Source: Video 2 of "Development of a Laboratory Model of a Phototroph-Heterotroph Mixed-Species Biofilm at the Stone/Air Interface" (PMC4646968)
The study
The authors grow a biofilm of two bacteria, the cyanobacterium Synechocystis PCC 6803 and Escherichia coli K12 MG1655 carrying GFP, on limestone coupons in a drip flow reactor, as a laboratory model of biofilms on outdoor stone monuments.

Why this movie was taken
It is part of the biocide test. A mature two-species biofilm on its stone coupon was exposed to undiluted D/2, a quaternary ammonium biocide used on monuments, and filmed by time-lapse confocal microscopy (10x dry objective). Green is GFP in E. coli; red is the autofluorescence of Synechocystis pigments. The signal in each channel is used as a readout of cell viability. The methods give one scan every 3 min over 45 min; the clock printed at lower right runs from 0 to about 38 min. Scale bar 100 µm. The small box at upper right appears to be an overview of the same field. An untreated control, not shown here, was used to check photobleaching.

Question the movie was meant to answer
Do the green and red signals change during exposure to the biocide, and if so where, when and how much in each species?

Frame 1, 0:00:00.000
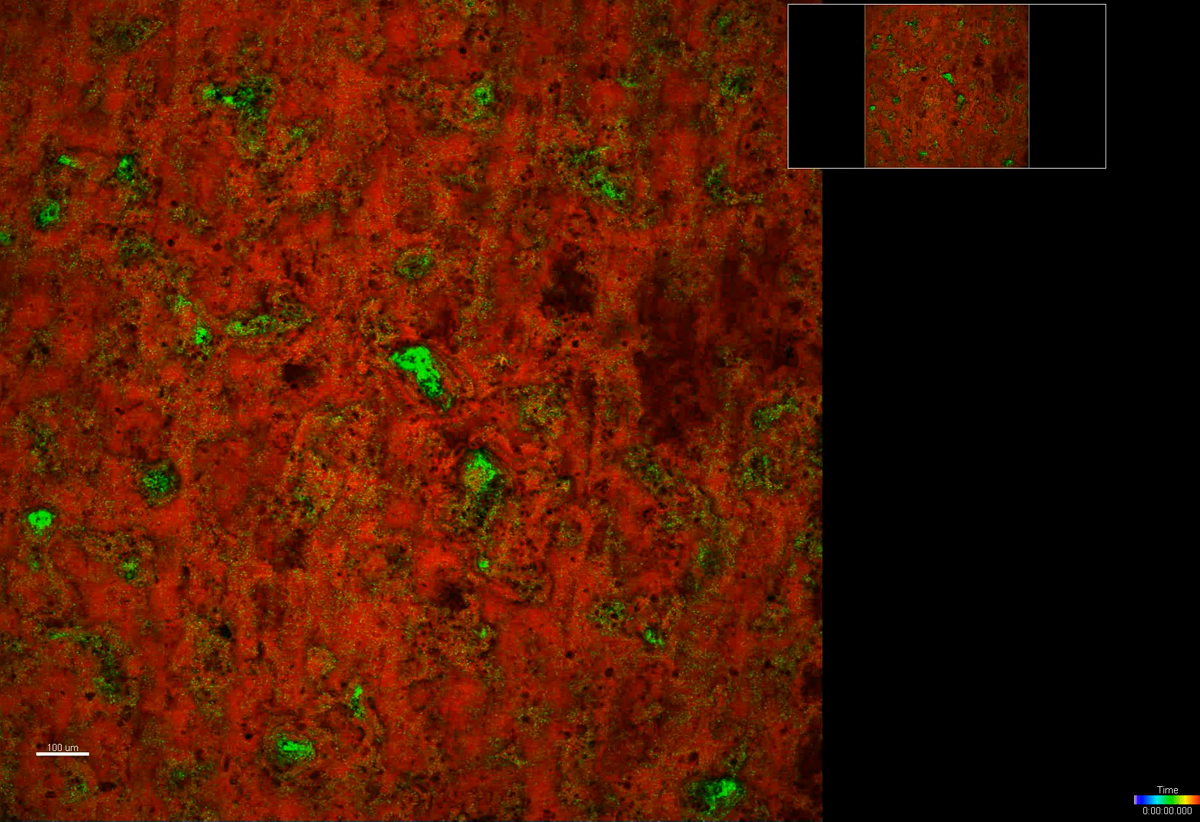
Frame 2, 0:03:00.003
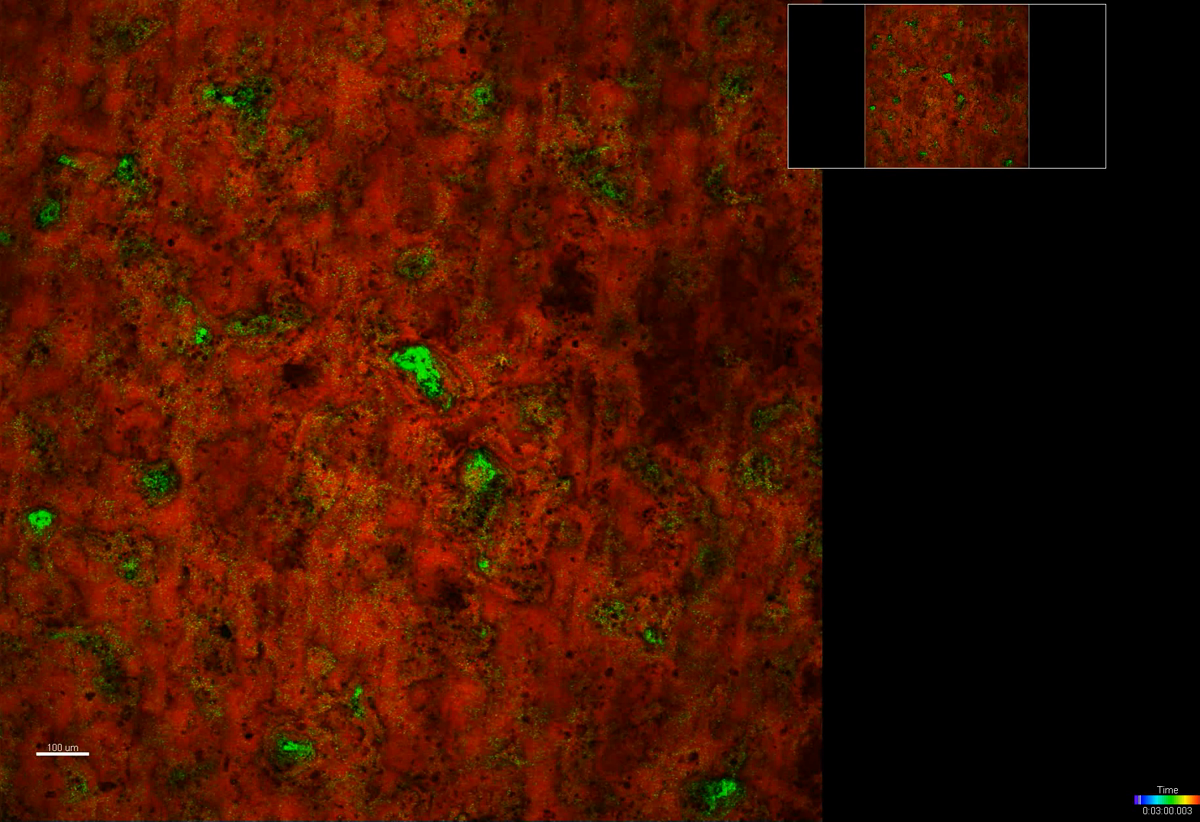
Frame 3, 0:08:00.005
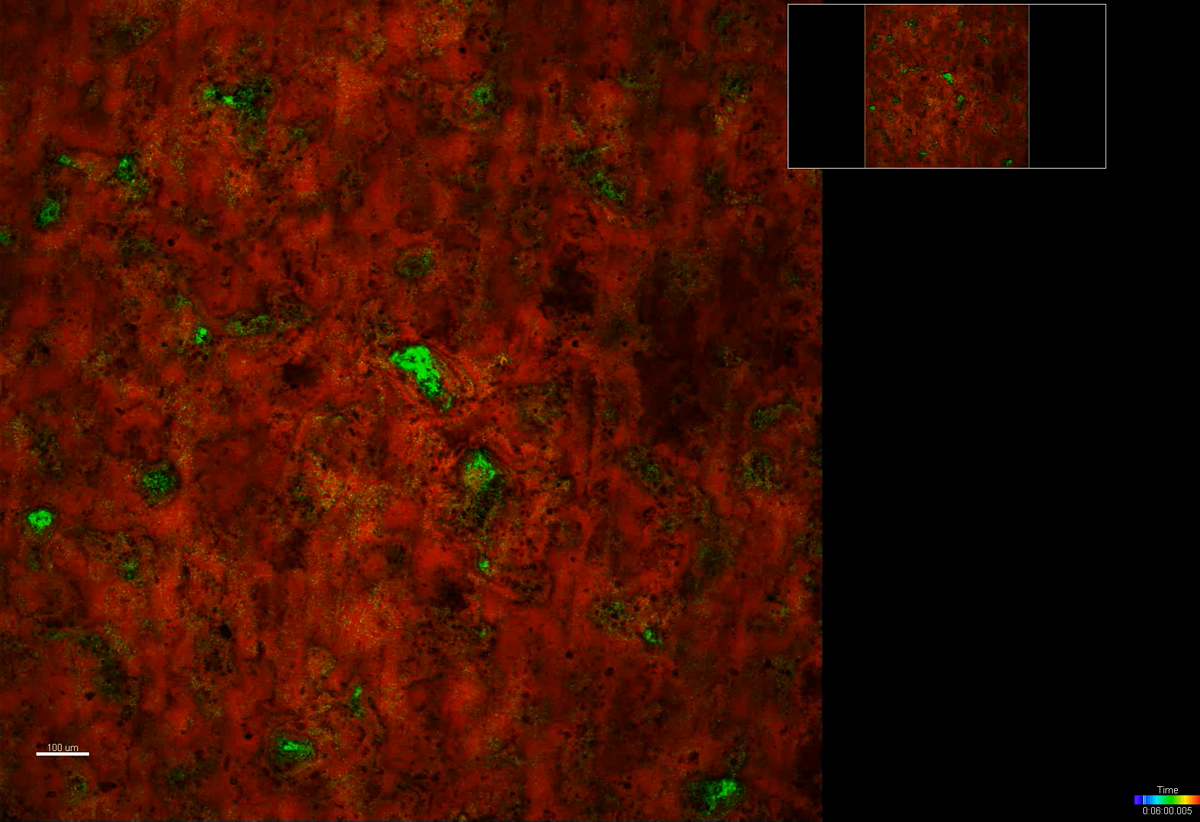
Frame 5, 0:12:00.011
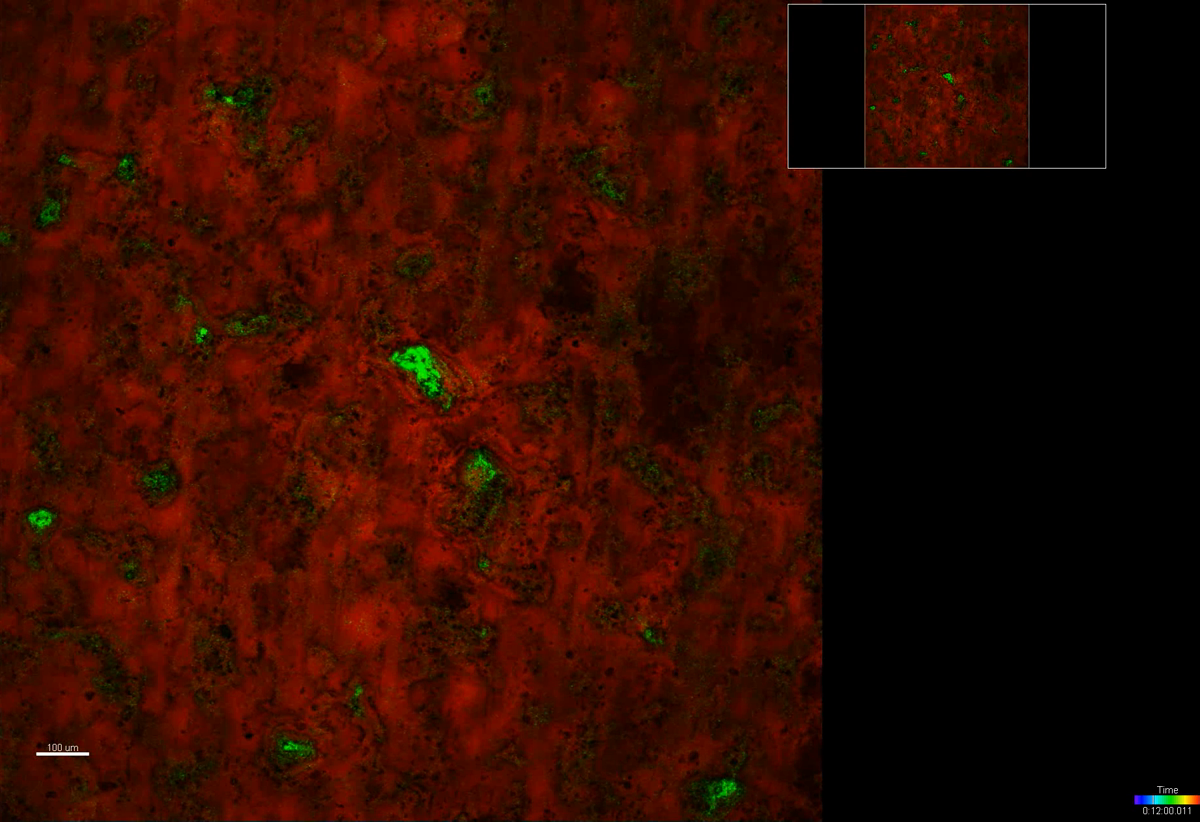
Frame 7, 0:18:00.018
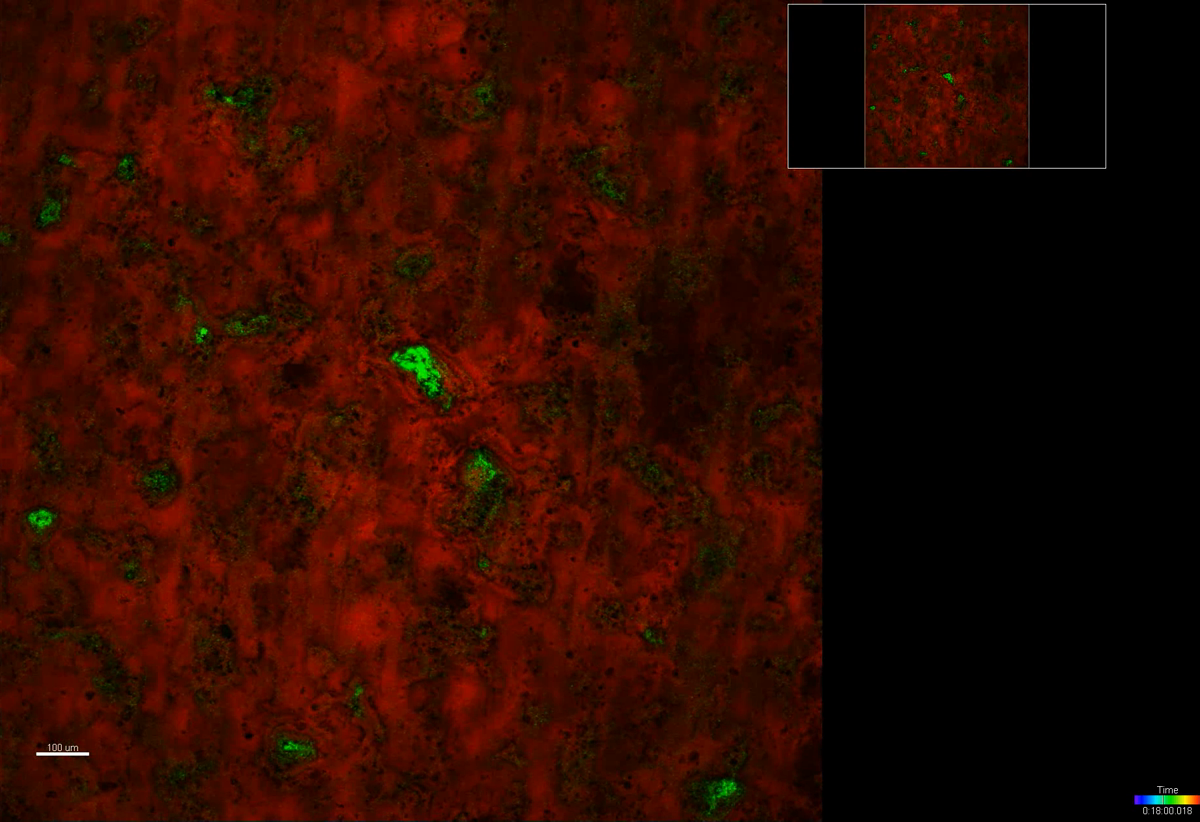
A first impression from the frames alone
GFP retention is graded by E. coli cluster size. The frames show scattered E. coli losing most GFP by about 12 min, small clusters ending near a quarter of their start, and the large central microcolony near 70% (values from the notes). Slow biocide entry, binding of the cationic biocide to outer cells and matrix, slow GFP escape, or greater cluster thickness could each produce this. The central cluster's margins fade before its core, which fits hindered transport, but its neighbour fades evenly, so one transport rule does not fit all clusters. Higher biofilm coverage is known to lower biocide efficacy elsewhere, so the gradation is expected in kind. Its closeness, and its independence from starting brightness, are less expected. Survival is not shown.

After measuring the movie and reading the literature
A few big E. coli clumps stay greener
In one field of a two-species biofilm soaked in a cationic biocide, 4 of the 6 largest E. coli clumps kept more green signal than almost all the 96 smaller ones, whose signal fell to about a fifth with only a weak effect of size; why, and whether any cells survived, is untested.

What cannot be tested comes first. There are no raw z-stacks, no second treated field, no control movie, no viability stain. The cause of any size effect, and survival, are therefore untested.

D/2 is a cationic biocide, and GFP loss from E. coli is the paper's readout of lost viability. The first reader saw retention closely graded by cluster size. What I see is looser. In the one field, 4 of 6 clusters above 300 pixels keep more GFP than 95% of the 96 smaller ones after near-ceiling pixels are excluded; 2 of 6 do not. The difference holds without the central cluster, at other thresholds (6 of 8; 2 of 3), at matched brightness and under display gamma. The untreated control lost under 5% by whole image, and its clusters look unchanged.

The gradient itself is weak but present. Bins below 300 pixels rise from 0.20 to 0.27, with rho 0.22-0.37 across thresholds, though not significantly below 100 pixels. I first read this as flat with a step; a hinge or a line in area fits better. Small fragments beside large clusters also keep more (n=6).

The transport argument is mixed. The central margin seemed to fade before the core because the core sits at the display ceiling; unsaturated rim and core end alike. Half-time does not track area, and 5 of 6 large clusters take 5-7 min, the central one 22 min. Against a pure residue account, larger clusters complete less of their loss by 12 min at two of three thresholds.

Optics remain a serious rival. Blurring frame 1 creates a size gradient, red texture softens during the run, and many clusters drop together between frames 8 and 10. Contrast within the central cluster nonetheless rises. Autofluorescent material in the bright objects cannot be excluded.

The paper shows the surviving clusters in Figure 5h-j but averages whole images and, in the passages read, reports no size dependence. The nearest known case is colistin on GFP E. coli biofilms, where large microcolonies hold survivors. What is left as new is one field of a stone biofilm under a quaternary biocide: an ordinary result in kind.

A caution: the movie's green falls further than its red (0.32, 0.54), opposite to Figure 5b, whose green curve tracks the movie's red. Display scaling could explain this, and Figure 5b's red matches neither channel, so I do not claim mislabelling.

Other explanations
1) Hindered transport in particular (about 25%, part of the 50%). For: central cluster half-time 22 min; larger clusters complete less of their loss by 12 min at two of three thresholds. Against: 5 of 6 large clusters have ordinary half-times, half-time does not track area, and the unsaturated central rim and core end alike. 
2) Optics: focus or scatter change, out-of-focus light over thick clusters (about 25%). For: blurring frame 1 alone makes a size gradient (blur 8 px: 0.47, 0.48, 0.52, 0.66), red fine texture falls from 0.065 to 0.030, and many clusters drop together between frames 8 and 10 (median 0.79). Against: medium-scale contrast in the central cluster rises from 0.28 to 0.40; its fine-to-medium ratio does fall (0.46 to 0.33), so defocus is not fully excluded. 
3) Non-bacterial autofluorescence in the bright objects (about 15%): untested, no spectra. 
4) Display ceiling as main cause (about 5%): explains the margin-core effect but not 0.62 versus 0.25 after excluding bright pixels. 
5) Photobleaching (about 5%): whole-image control loss <5%; not measured per cluster.

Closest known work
PMC2270907 (opened at passages), nearest: GFP E. coli biofilms under the cationic peptide colistin; gradual penetration into microcolony centres, and large microcolonies hold a surviving, regrowing subpopulation. Same: GFP E. coli, cationic membrane-active agent, large microcolonies differ. Differs: hours not minutes, propidium iodide and regrowth, conjugative pili, no phototroph or stone. Left as new: only a quaternary biocide on a phototroph-heterotroph stone biofilm, with per-cluster GFP retention measured in one field. 
PMC3433435 (opened at passages): same time-lapse fluorescence-loss method with peracetic acid on B. subtilis; patchy loss in a matrix-rich strain. No size analysis in passages read. 
PMC10333797 (review, opened at passages): patterns are biocide- and strain-specific; matrix sorption slows penetration; capture of cationic QACs likely. 
PMC2897293 and PMC5726120 were tried and are not in the open collection, so not used.

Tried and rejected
Margin-before-core fade: rejected, display ceiling. Scattered cells as a separate grade: not established. My own 'flat below 300 px, then a step': withdrawn, since the small-size rise is significant and a step fits worse. My own 'size sets the residue and not the speed': narrowed, because the share of loss by 12 min falls with area at two thresholds. Position in field: no correlation. Starting brightness as driver: little effect given area. Drift: under 0.7 px. A check returned nothing and was rerun as a check.

